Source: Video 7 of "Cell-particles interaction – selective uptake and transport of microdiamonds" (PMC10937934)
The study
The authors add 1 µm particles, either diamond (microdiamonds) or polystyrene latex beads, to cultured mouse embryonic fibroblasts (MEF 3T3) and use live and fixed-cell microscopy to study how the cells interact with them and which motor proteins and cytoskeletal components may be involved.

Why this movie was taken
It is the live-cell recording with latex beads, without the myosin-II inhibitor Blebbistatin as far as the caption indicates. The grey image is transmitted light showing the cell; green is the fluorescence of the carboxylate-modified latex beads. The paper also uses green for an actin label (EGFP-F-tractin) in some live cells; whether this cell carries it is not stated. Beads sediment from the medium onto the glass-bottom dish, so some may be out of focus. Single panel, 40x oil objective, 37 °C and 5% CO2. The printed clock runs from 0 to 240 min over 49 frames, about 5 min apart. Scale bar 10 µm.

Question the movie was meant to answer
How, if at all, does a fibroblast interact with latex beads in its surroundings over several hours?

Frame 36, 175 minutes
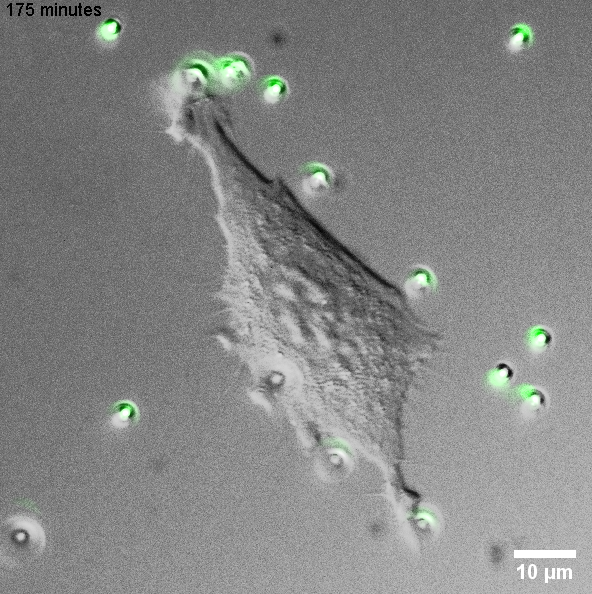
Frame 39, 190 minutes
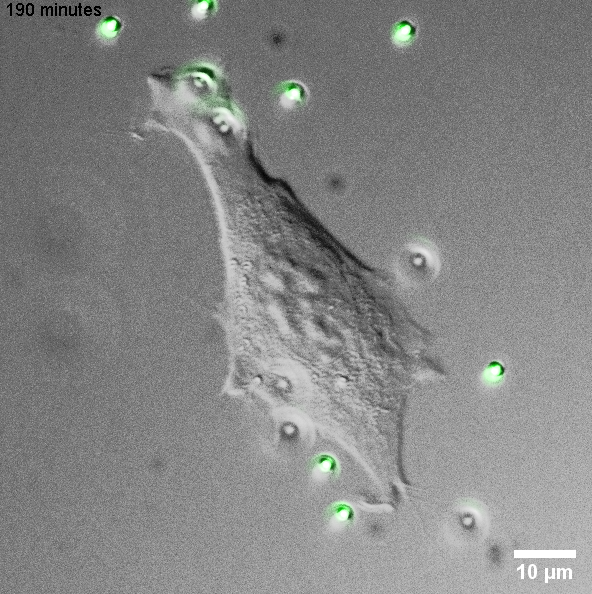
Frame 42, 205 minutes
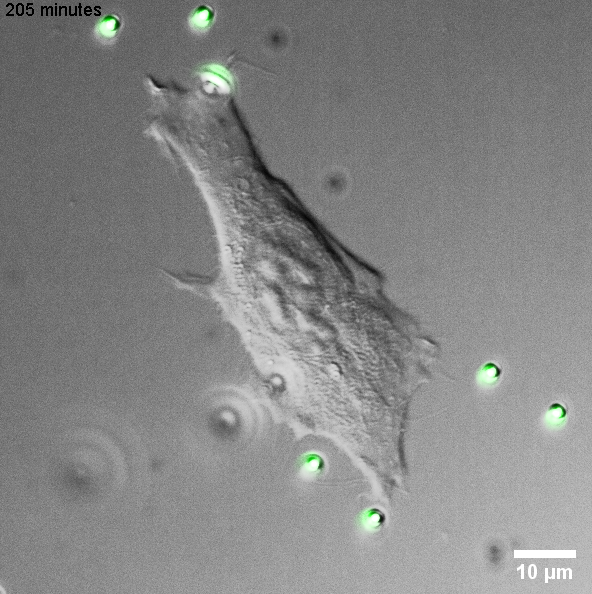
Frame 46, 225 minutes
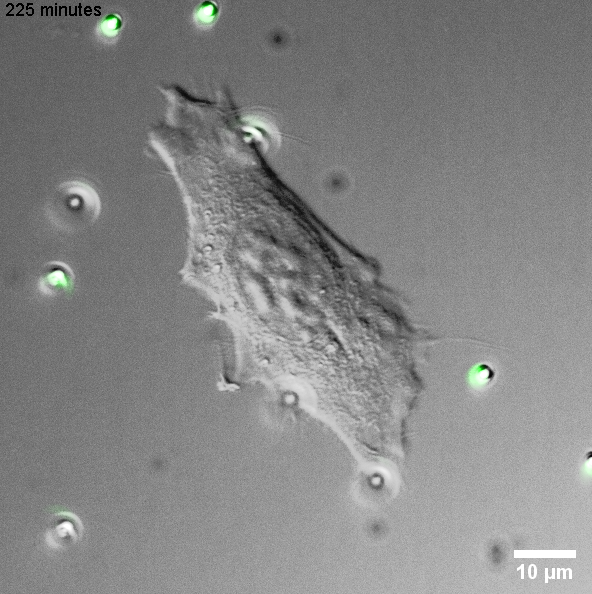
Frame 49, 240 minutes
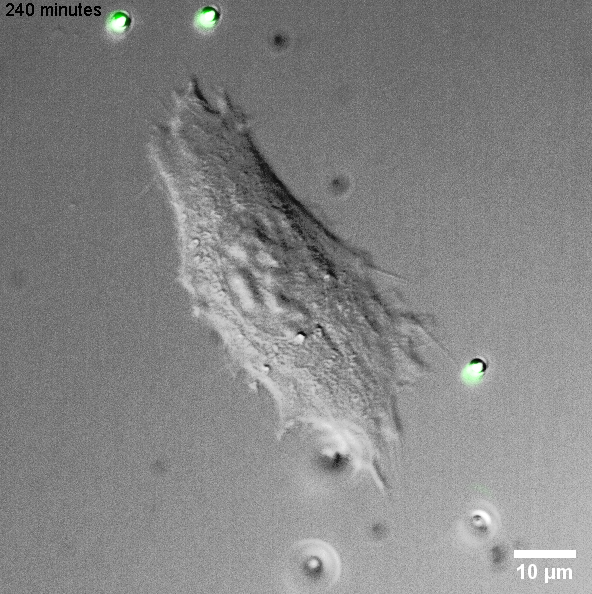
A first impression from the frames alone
Nucleus travels about 10 µm toward the former tail as that tail becomes a broad, ruffled front. Seen: the nucleus stays within a few micrometres until about 175 min. It then moves roughly 10 µm toward the process end and the concave flank by 240 min. Over the same period the slender process end flares into a fan about 15 µm across and stays wide, while the broad end narrows and draws back. Known: nuclear position in fibroblasts depends on actomyosin and LINC-complex coupling, and nuclei can move before the cell body does. Inference: the cell is probably reversing its axis by moving the nucleus before it translocates. This is the largest sustained directed movement in the recording, and it is unrelated to the stated bead question. Asymmetric contraction or release at the broad end could also shift the nucleus without any polarity switch.

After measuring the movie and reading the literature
Fibroblast body shifts toward its widening tail
In the last hour of this movie of one fibroblast, the cell's thin tail widens into a ruffled fan and the nucleus then moves about 10 µm toward it together with the surrounding cytoplasm, as cells often do when they change shape; no bead effect or reversal of migration is shown.

The claim that can be kept covers one cell and one event. What would decide cause or reversal (longer imaging, centrosome, actin and adhesion labels, a bead-free control) is not available, so those parts are untested.

The movement itself is real. For three hours the nucleus wanders by no more than about 4 µm. From 180-185 min it moves steadily up and to the left, and by 240 min it lies 9.5-10.1 µm from its 175 min position; two trackers agree. Fixed spots shift by less than 1 µm, although frame 49 is a little less secure. Meanwhile the process end widens from under 2 µm to about 15 µm and ruffles. The broad end narrows from 28-34 to 21 µm at 230 min, but measures 25 µm at 240 min.

The idea that the nucleus moves before the cell body is poorly supported. A side spur and fan appear at 170-175 min, before the nucleus starts. Between frames 39 and 49 patches inside the nucleus and most tracked cytoplasm around it moved alike, about 37 px left and 27 px up. The centre of the outlined cell moved 7.7 µm against 8.2 µm for the nucleus between frames 34 and 47.

Some measurements go the other way. From frame 36 the nucleus moves about 9.6 µm and the centroid 4.9 µm. The distance from nucleus to fan tip falls from 41.6 to 32.9 µm while that to the rear hardly changes. Some peripheral patches moved less, and none was tracked reliably inside the fan. So the central body moves toward the fan end, and a modest lead of the nucleus over the cell's centre remains possible. Outlines were hand-drawn.

A finished reversal is not shown. The tip stays near its 175 min position and behind its starting position, and the rear was as far in at frames 29-34 as at the end. The original front and rear are assumed from shape.

Beads sat at the tip before it flared, but had been near it since 10 min without effect. No other movie tests this: two latex-only movies are blebbistatin-treated, and Video 10, alike by eye, contains diamonds and a neighbouring cell.

Supp. Fig. 2 of the source paper shows this very change, but the text reports only low interaction with beads. Coupled nuclear and cell-body shifts between the ends of elongated cells are documented in glioma cells, with earlier fibroblast work cited there. This is an ordinary example.

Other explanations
1. Nucleus actively moved ahead of the cell body (first reader's reading): about 12%. For: it outruns the centroid from the frame-36 and frame-34 baselines and approaches the fan tip. Against: perinuclear cytoplasm moves with it; the fan comes first.
2. Completed polarity reversal with migration toward the former tail: cannot tell; the needed longer recording does not exist. For: wide ruffled tail end. Against: the tip does not advance past its frame-36 position and lies about 5 µm short of its frame-1 position. The original front and tail are assumed from shape.
3. Release or contraction at the broad end as the main driver, within the best explanation: about 25%. For: broad-end width lower late. Against: width partly recovers at frame 49 (25.3 µm), base was as far in at frames 29-34, and the flare precedes the shift.
4. Bead contact at the tip set off the fan: about 6%. For: clusters at or over the tip in frames 24-36. Against: beads touched or neared the tip from 10 min without effect, are mobile and often out of focus; one event, no bead-free control.
5. Stage drift or focus artefact: less than 2%; drift mostly under 1 µm, though frame 49 alone may carry about 1 µm extra.

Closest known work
Nearest opened: PMC3972233 (passages). Glioma cells on narrow adhesive lines show oscillation of the nucleus or the whole cell; in U87 nucleus and cell centroid are strongly coupled and driven by actomyosin. It cites earlier 'auto-reverse nuclear migration' in glioma cells and primary fibroblasts (Szabo et al., not opened). Same: nucleus shifting between ends, coupled to the cell body. Differs: patterned lines, many cells, repeated cycles, drugs. What is left as new here: only one unpatterned 3T3 cell in which the shift follows a tail flare; no new principle.
PMC4079688 (opened): its correction, with the nucleus-centroid cross-correlation legend.
PMC8730821 (opened, search passages only): moving cell boundaries shape the nucleus through the cytoskeletal network; about shape, not position.
PMC7463699 (abstract only): mass and nucleus reposition as fibroblasts polarise.
PMC6373915 (abstract only): nuclear and Golgi position in fibroblasts triggered to polarised motility.
PMC3907232: recalled as the work on actomyosin pulling the nucleus forward; not available, a lead only.

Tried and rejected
Automatic texture segmentation swallowed bead rings and dark spots; its areas and centroids were discarded for hand outlines. Long-lag template matching from frame 36 back to frames 1-13 scored only 0.40-0.42, so early positions rest on frame-to-frame chaining. Single-granule tracks were not used: those on the left flank jumped to the edge, and the one behind the nucleus moved (-58,-53) px with one poor match (0.55), more than the nucleus's (-39,-26). Flow vectors outside the cell or under beads are noise. Nuclear movement in Videos 2 and 10 was looked at by eye only; beads and neighbouring cells hide outlines.

